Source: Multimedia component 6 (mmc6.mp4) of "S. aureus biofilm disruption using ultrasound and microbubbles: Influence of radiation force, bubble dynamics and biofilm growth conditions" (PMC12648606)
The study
The authors grow S. aureus SH1000 biofilms in microfluidic channels, add lipid-shelled, perfluorobutane-filled microbubbles (mean about 1 µm, with a small subpopulation above 10 µm), and apply 1.1 MHz focused ultrasound at a peak negative pressure of 360 or 2500 kPa.

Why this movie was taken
To watch bubbles on the chip during exposure. It is high-speed transmitted brightfield with no fluorescent marker, in a single panel. Ultrasound comes from above, in short bursts repeated every 1 ms. Large bubbles are seen individually; small ones appear as a speckled grey background. The file has no descriptive caption; field size and file order suggest the 2500 kPa condition at the edge of the focal region (focal radius 0.685 mm). Whether a biofilm is present in this field is not stated. The red clock runs from -24.20 to 115.00 ms, about 0.2 ms per frame; time zero is presumably ultrasound onset. Scale bar 100 µm; field about 866 µm wide.

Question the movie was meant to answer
How, if at all, do small and large microbubbles respond to ultrasound at this pressure, and on what timescale?

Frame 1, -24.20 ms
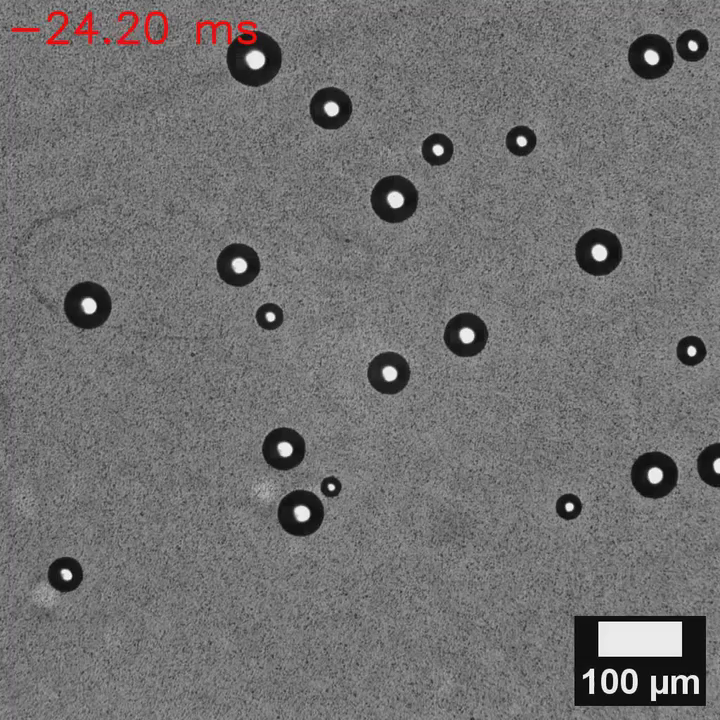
The system is a suspension of gas bubbles, each a perfluorobutane core in a lipid shell that slows dissolution and coalescence. Because gas is far more compressible than water, an ultrasound field makes the bubbles swell and shrink. Gentle oscillation drives local streaming and shear, whereas strong driving can cause violent collapse, and both are known from other work to disrupt biofilms and aid drug penetration. Size sets the response: a free bubble resonates at 1.1 MHz at about 6 µm diameter, so the roughly 1 µm bubbles lie below resonance and the large ones far above it. The experiment asks whether these two populations oscillate, move, merge or vanish, and how fast.

Now the suspension is at rest, presumably before ultrasound onset. About twenty large bubbles, roughly 25 to 65 µm across, are round and mostly separate; their gas refracts light outward, leaving dark rims around bright centres. Between them, the even fine speckle is attributed to a dense population of small bubbles. A few pale patches, some beside large bubbles, may be places where small bubbles are sparse. S. aureus cells are also about 1 µm wide, so the speckle cannot show whether a biofilm is present.

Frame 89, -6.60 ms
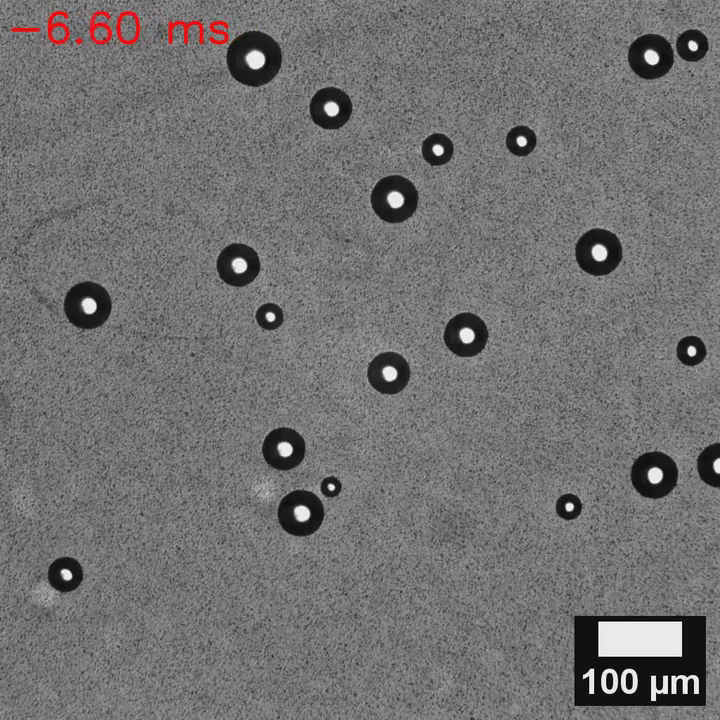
The bubbles stay at rest through this interval, as expected before ultrasound begins. Every large bubble keeps its size, place and sharp outline for 17.6 ms, so I see no dissolution, merging or flow large enough to measure. A free, shell-stiffened 50 µm bubble should rise at about 1.4 mm/s, or roughly 25 µm in this time. The steady focus therefore suggests that the large bubbles have already floated up against the channel roof, though a side view would be needed to confirm it.

The fine speckle also holds its texture, and the pale patches persist beside the same large bubbles. A free 1 µm particle would diffuse only about 0.1 µm in this time, so this stillness cannot tell floating bubbles from attached ones, or from bacteria. What it does provide is a baseline: displacement or clearing within a few milliseconds of onset would be far faster than this resting behaviour.

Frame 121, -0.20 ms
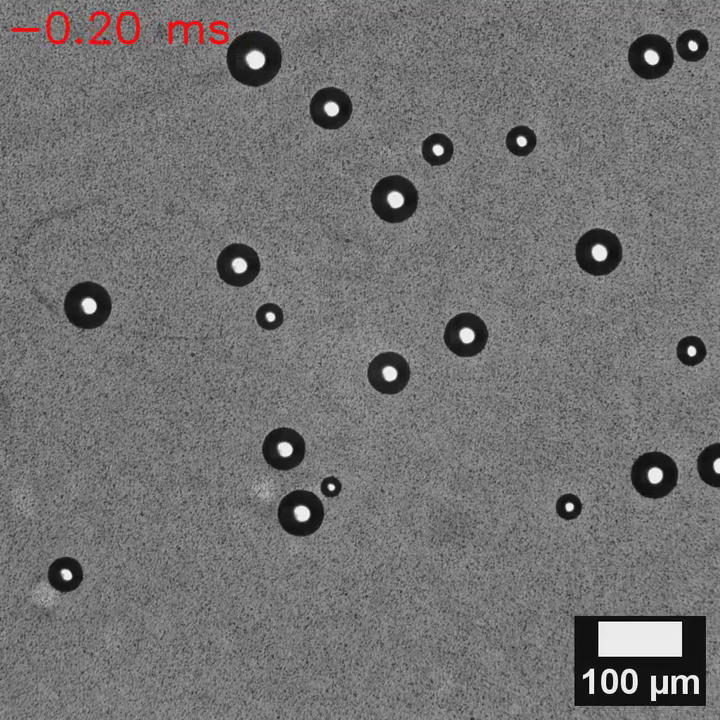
The bubble suspension is still at rest 0.2 ms before the presumed onset. All the large bubbles keep their size and position, including close neighbours that a sound field might pull together, and the speckle and pale patches are unchanged. This interval would have held about six bursts at the 1 ms repeat, yet no stepwise shift appears. That fits ultrasound being off, although stillness alone cannot exclude a field too weak to move anything.

The resting baseline now spans 24 ms, so neither gas loss nor background flow should be mistaken for a fast response after time zero. One cycle at 1.1 MHz lasts about 0.9 µs, so a 0.2 ms frame interval covers roughly 220 cycles. The movie therefore cannot follow the bubbles' individual oscillations and can show only their net results, such as displacement, merging, fragmentation or clearing of the small bubbles.

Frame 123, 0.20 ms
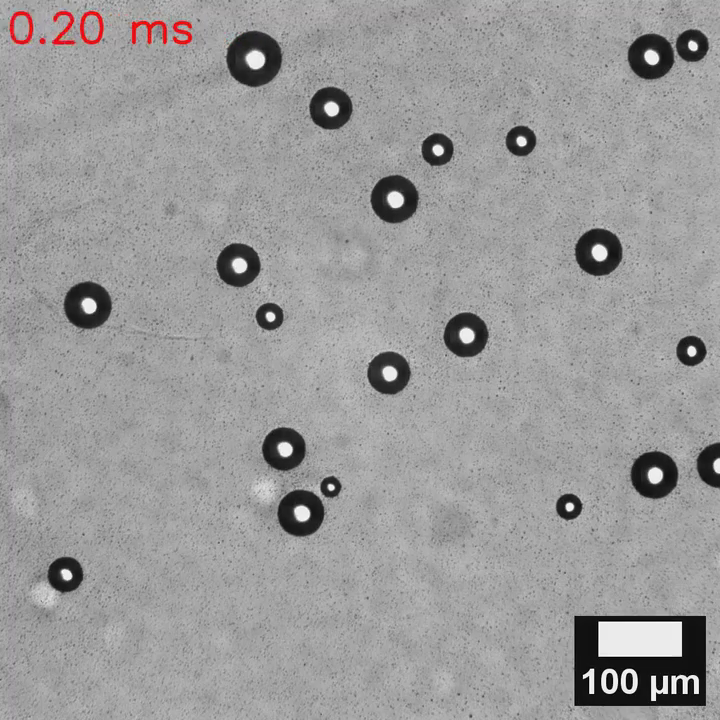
The small microbubbles respond almost at once. Within at most 0.4 ms, consistent with the first burst, most of the dense fine speckle disappears across the whole field, leaving scattered dark dots on a brighter background. That brightening indicates that light-scattering gas has been lost, since bubbles merely pushed out of focus should still dim the light. Bacteria would hardly vanish this evenly, so the speckle was mainly small bubbles, resolving much of my earlier uncertainty.

Violent expansion and collapse probably broke the shells and fragmented the gas cores into pieces too small to see, which then dissolve. Passive dissolution of intact bubbles should be slower. The remaining dots may be survivors, newly merged bubbles or previously hidden particles; some merging is possible but not seen directly.

The large bubbles keep their size, place and round outline. Far above resonance, they show no net response yet, though oscillations between frames would be missed. The persistent pale patches did not depend simply on local small-bubble scarcity, as I suggested.

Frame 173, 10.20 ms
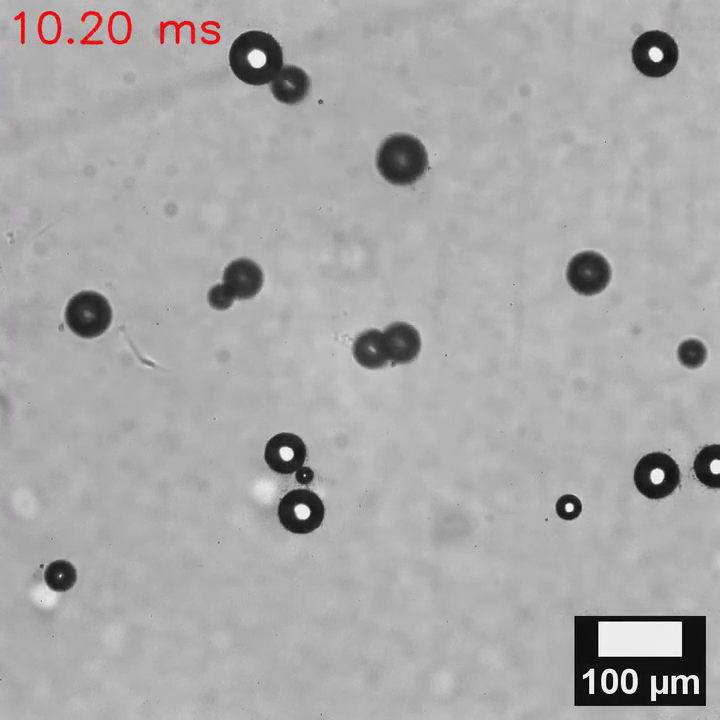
The system now responds burst by burst. The small bubbles clear in steps about 1 ms apart, with little change between steps, so repeated bursts rather than passive dissolution remove the leftovers. Most dots are gone by 3.8 ms, although a patch around the large bubbles at the lower right lasts until about 7 ms.

The large bubbles are tugged from the first millisecond. Each burst shifts many of them by up to a few µm, mostly toward their neighbours, and they return almost fully before the next. The typical tug grows from 0.4 µm at 1 ms to 1.8 µm at 5 ms. Bubbles well above resonance pulsate in phase and should attract one another (secondary Bjerknes force), which fits these directions. The recoil suggests that something still holds them, perhaps contact with the roof.

From about 6 ms they break away. Some smaller ones go first, jumping about 30 to 35 µm toward a neighbour in one burst and then resting. Many also lose their sharp rims and bright centres, so they have left the focal plane, probably pushed down from the roof by radiation force. Near the upper centre, three bubbles give way to one about 61 µm across, near the 66 µm expected from their summed gas, allowing for defocus, so they probably coalesced. A thin filament beside one bubble bends, suggesting local flow.

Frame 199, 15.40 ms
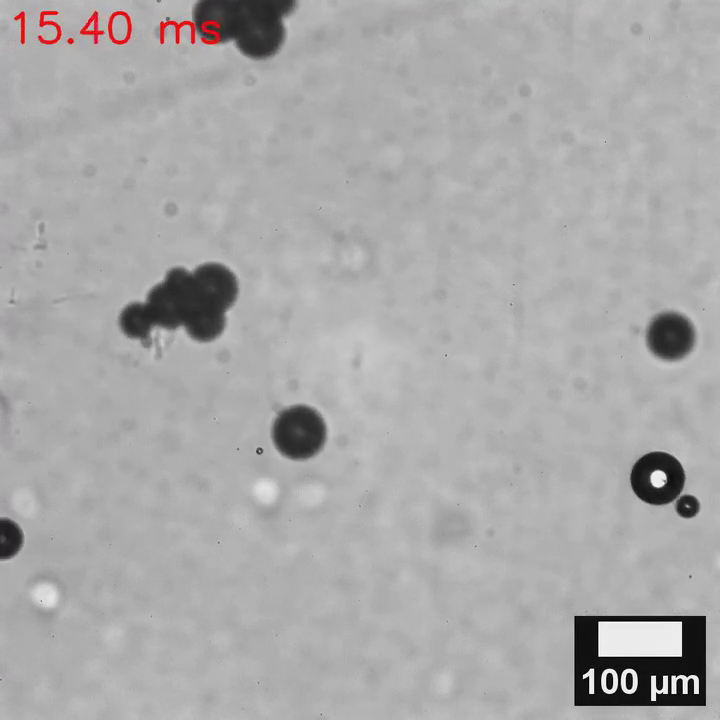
The large bubbles now gather and coalesce, so most of their gas is packed into fewer, bigger bodies. Two bubbles about 50 µm across come side by side by 14.6 ms, and by 15.0 ms one of about 63 µm has replaced them, as expected if their gas were conserved. Similar mergers occur in at least three other groups. A few gas bodies about 7 µm wide appear beside the merging pair, so a little gas may be shed.

The motion comes in pulses. Bubbles smear in the frames nearest each whole millisecond and are sharper in between, as expected if each burst kicks them. The bubble below the upper pair moves about 40 µm, then about 50 µm, then more than 70 µm in successive millisecond steps as the gap closes, which supports secondary Bjerknes attraction strengthening at close range. Bubbles from outside the view take part too: one enters from the left and one from the top, and both join groups here.

Contact does not merge them immediately: one pair touches for about 4 ms before a single body near 60 µm takes its place. Liquid films and lipid shells probably delay fusion, although some overlaps may be only in depth. The filament follows the moving bubbles, consistent with local flow. A second pale patch emerges where a large bubble sat, so such patches may be traces on the wall.

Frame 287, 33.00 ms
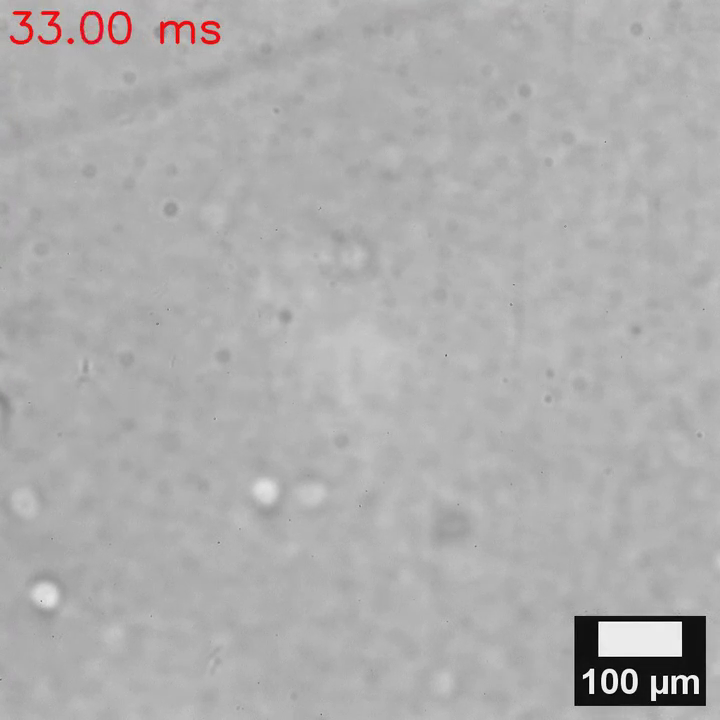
The large bubbles leave the field as intact gas bodies, so the loss of gas here is mainly transport rather than destruction. They cross the right and top edges by about 18 ms and the left edge last, where a bubble is still seen whole up to the edge before it clears by 21 ms. Their fate outside the view is unknown.

The merged 63 µm bubble shows how they travel: it shifts about 145 µm between 15.8 and 16.2 ms, over 350 mm/s on average, then only 50 and 20 µm in the next two 0.4 ms steps. It keeps its size, so a burst probably kicks it and drag then slows it. A lone 67 µm bubble near the left even moves back into the field by about 60 µm before it leaves.

Exits on three sides do not fit one uniform stream. Attraction to bubbles outside the view fits better, though uneven radiation force or local streaming could contribute.

Small fragments first follow toward the lower left at about 25 mm/s and slow within about 4 ms. A rod-like fragment then reverses at about 3 mm/s, probably in residual or return flow; its identity is unknown. The fine speckle does not return, so small bubbles are not replenished. The pale patches stay fixed, which favours features of the wall or optical path.

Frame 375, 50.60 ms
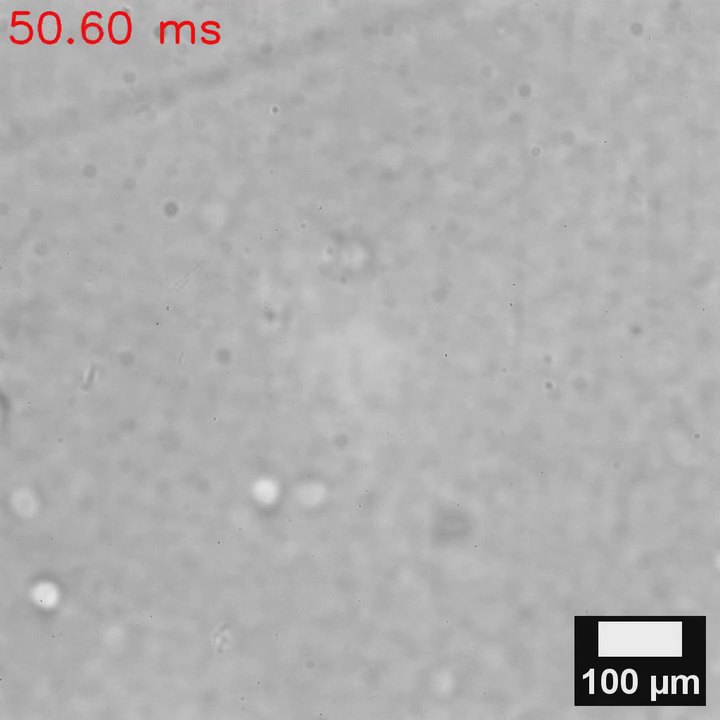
The suspension is settling into a nearly gas-free state in which the surrounding liquid is losing its motion. One dark fragment left of centre drifts at about 1.6 mm/s over the first half of this interval and 0.5 mm/s over the second. A rod-like fragment farther left turns and shifts slightly, then almost stops.

The remaining drift is not uniform: one fragment moves left, another moves toward the top, and the rod shifts the opposite way. This suggests a weak, decaying circulation rather than steady return flow in one direction. Viscosity would brake such flow once the large bubbles driving it had gone, and their absence explains the slowing whether or not bursts continue. Relaxation of a flexible chip is another possibility.

Several fragments change outline or sharpness, consistent with tumbling or depth changes, but whether they are shell lipid, biofilm or other material remains unclear. No large bubble returns and the fine speckle does not recover, so the clearance has persisted to 50 ms. Bright spots and pale patches stay fixed, unlike the suspended fragments.

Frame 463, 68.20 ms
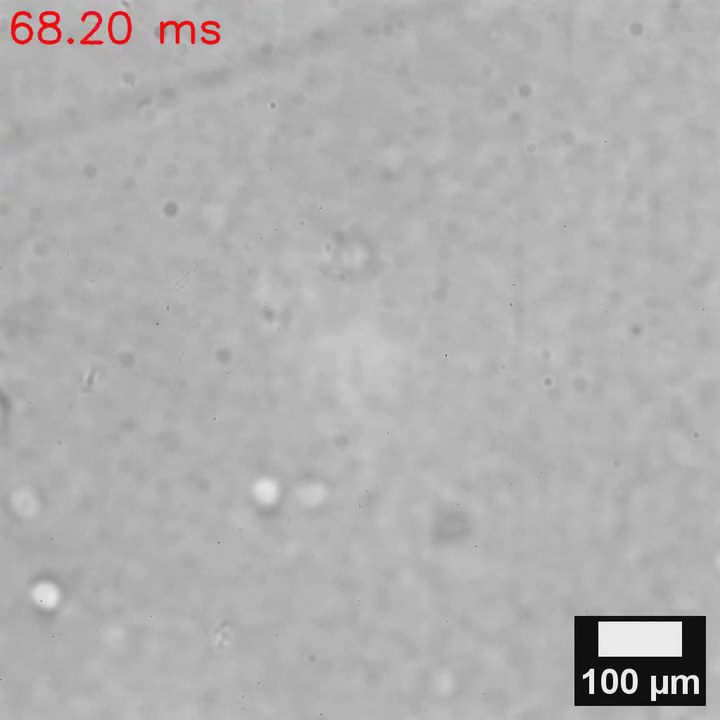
The liquid is now almost still, leaving a nearly gas-free field with only a slow residual drift. The few mobile fragments move about 4 to 8 µm in 17.6 ms, or roughly 0.2 to 0.4 mm/s, compared with up to 1.6 mm/s in the previous interval. Micrometre-sized particles would diffuse only about 0.1 µm in this time, so weak flow still carries them.

The clearest movers, in the upper, right and lower parts of the field, all shift toward the top edge. My earlier picture of a decaying circulation therefore looks less secure, and a slow common flow fits better. Viscosity should stop unforced flow within roughly 10 ms in a channel a few hundred micrometres deep (the depth is not given), so something probably still drives it, such as weak streaming, bubbles outside the view or chip relaxation.

The rod-like fragment has nearly stopped, perhaps near a wall. Neither bubble population returns, so clearance persists to 68 ms.

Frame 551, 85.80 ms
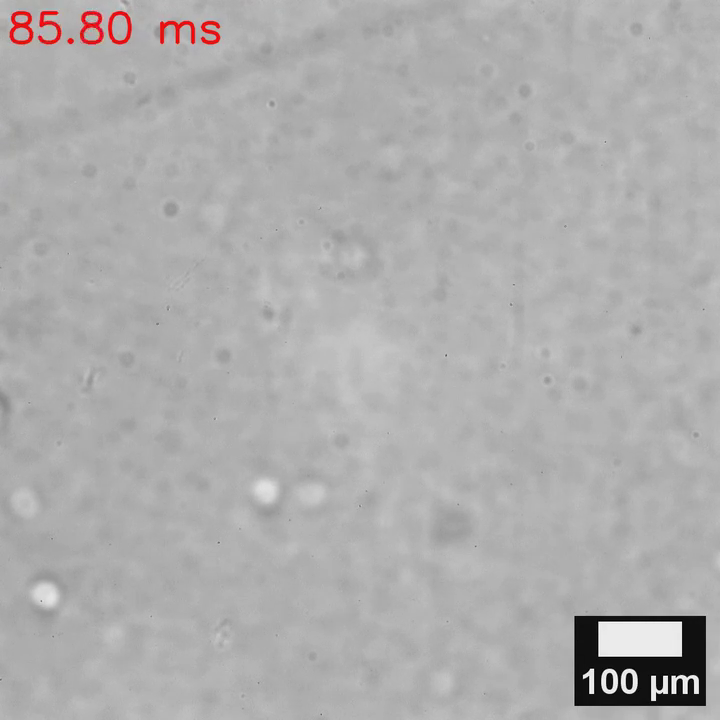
The liquid keeps losing its residual motion, while the field stays cleared of gas. The few mobile fragments, in the upper and right parts, still shift together toward the top edge and slightly left, but by only about 1 to 3 µm in 17.6 ms. That is at most about 0.2 mm/s, against 0.2 to 0.4 mm/s before.

Because the drift still fades, a steady driver such as constant streaming looks less likely. My claim that something must still be driving the flow was too strong: viscosity alone would give a decay time of about 20 ms in a channel 0.4 to 0.5 mm deep (the depth is not given). Slow chip relaxation remains possible.

The rod-like fragment and most other dots do not move measurably, so they are probably at or near a wall, or in the optics. No large bubble returns and no fine speckle reappears, so neither population has recovered by 86 ms.

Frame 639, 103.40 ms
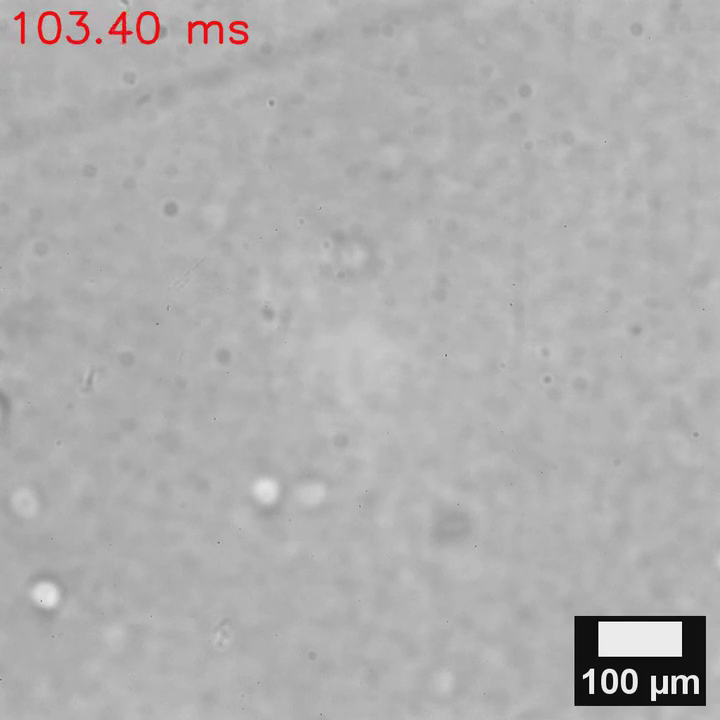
The field has practically come to rest, still cleared of both bubble populations. A few fragments in the upper and right parts shift by at most about 1 to 2 µm in 17.6 ms, roughly 0.1 mm/s or less and close to what I can measure. The rod-like fragment and the bright spots do not move. This fits the fading residual flow and gives no sign of renewed driving. Bursts may have ended, or may continue with too little gas left in view to move the liquid visibly; the frames cannot separate these.

The lasting clearance needs careful reading. Over 100 ms, a 1 µm bubble would diffuse only about 0.3 µm and rise less than 0.1 µm, so without flow, neighbouring bubbles could not refill the field. Non-recovery therefore shows that no visible bubbles regrew from remnants here, but evidence for small-bubble destruction still rests mainly on the abrupt brightening at onset.

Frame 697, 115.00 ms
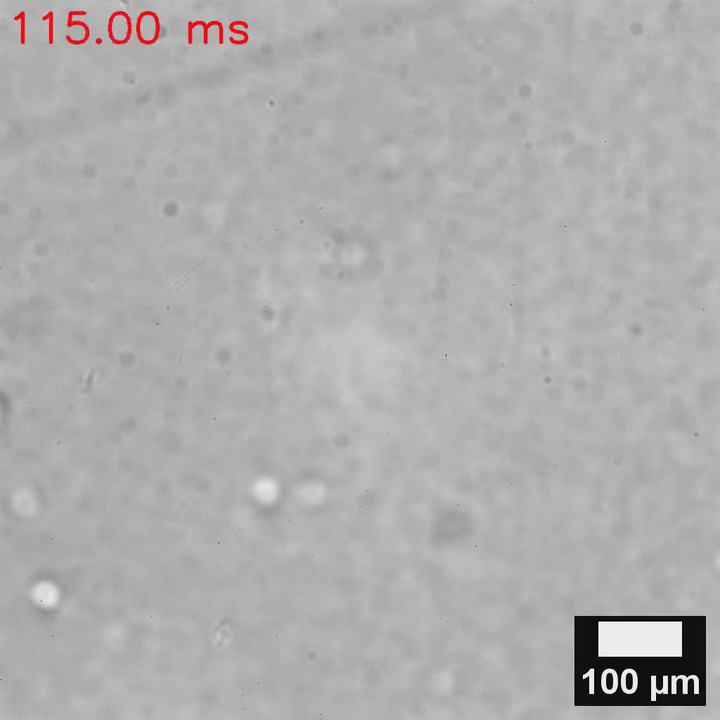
The system stays at rest and cleared of visible gas. Over these 11.6 ms no fragment moves by more than about 1 µm, so any remaining drift is below roughly 0.1 mm/s, and neither bubble population reappears. About eleven bursts would fit in this interval if ultrasound is still on, yet nothing jumps or clears further, as expected if little responsive gas remains.

The movie therefore shows two responses on different timescales. Most small bubbles vanish within 0.4 ms of onset and most of the rest by about 4 ms, in steps matching successive bursts, probably through violent collapse and fragmentation. The large bubbles are tugged toward one another from the first bursts but recoil, then break away from about 6 ms, coalesce, and leave by about 21 ms, probably driven by radiation forces. If so, small-bubble cavitation here is confined to the first several bursts, and later bursts would need fresh bubbles to repeat it. Whether any of this damaged a biofilm cannot be judged from these frames.

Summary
Ultrasound acts on gas bubbles whose size determines their fate. At rest, from -24.20 to -0.20 ms, about twenty large bubbles (25 to 65 µm) and a dense speckle of small ones stay still. By 0.20 ms most of the speckle has gone and the field is brighter, so the small bubbles have lost gas, probably by violent collapse, fragmentation and dissolution. The rest clear in steps about 1 ms apart, matching the bursts: most are gone by 3.8 ms and the last patch by about 7 ms.

The large bubbles, far above resonance, are tugged toward their neighbours from the first millisecond but spring back between bursts. From about 6 ms they break away, lose focus, jump burst by burst and coalesce, most clearly between 10 and 15.4 ms, with merged sizes close to those expected if gas is conserved. Secondary Bjerknes attraction probably draws them together. They leave across the left, top and right edges by 21 ms, still as whole bubbles. From 33 ms the liquid holds only small fragments, whose drift fades from about 2 mm/s to below about 0.1 mm/s by 115 ms. Neither bubble population returns.

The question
Both populations respond. Small bubbles mostly disappear within 0.4 ms, consistent with one burst, and most of the rest within 4 ms (compare -0.20, 0.20 and 3.8 ms). Large bubbles are pulled briefly at each burst from 1 ms, break away at about 6 ms, then merge and leave by 21 ms (5.0, 6.2, 10.20, 14.6, 15.40 and 20.6 ms).

The movie answers clearly for net fate and timescale, but only partly for mechanism. Frames 0.2 ms apart skip about 220 acoustic cycles, so oscillation and collapse are not seen. Large bubbles are not seen to break up inside the field, but their fate outside it is unknown. The 2500 kPa condition and the onset time are inferred, this is one field without a no-ultrasound control, and any effect on biofilm cannot be judged.

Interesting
1. Large bubbles feel each other before they break away. Their typical tug grows from about 0.4 µm at 1 ms to 1.8 µm at 5 ms, while the small bubbles clear. The small-bubble cloud may shield them by absorbing sound, or they may need several bursts to detach from the roof. The tugs and recoil are clear, but their growth and the delay are unexplained. Removing small bubbles beforehand should give full-sized tugs from the first burst if shielding matters, and a side view would test detachment.

2. Large bubbles travel in kicks: one of 63 µm shifts about 145 µm in 0.4 ms, over 350 mm/s, then slows sharply. If they slide close to a wall, such kicks could shear a biofilm after the small bubbles have collapsed. The pulsed sideways motion is well supported, but wall contact and biofilm damage are not. Fluorescent biofilm and flow tracers, with and without large bubbles, would test this.

3. Rod-like and irregular fragments remain after the gas clears, and a filament bends earlier. They could be shell lipid, detached biofilm or debris, and I cannot say which. Separate dyes for lipid, bacterial DNA and matrix, plus a biofilm-free channel, would distinguish these.

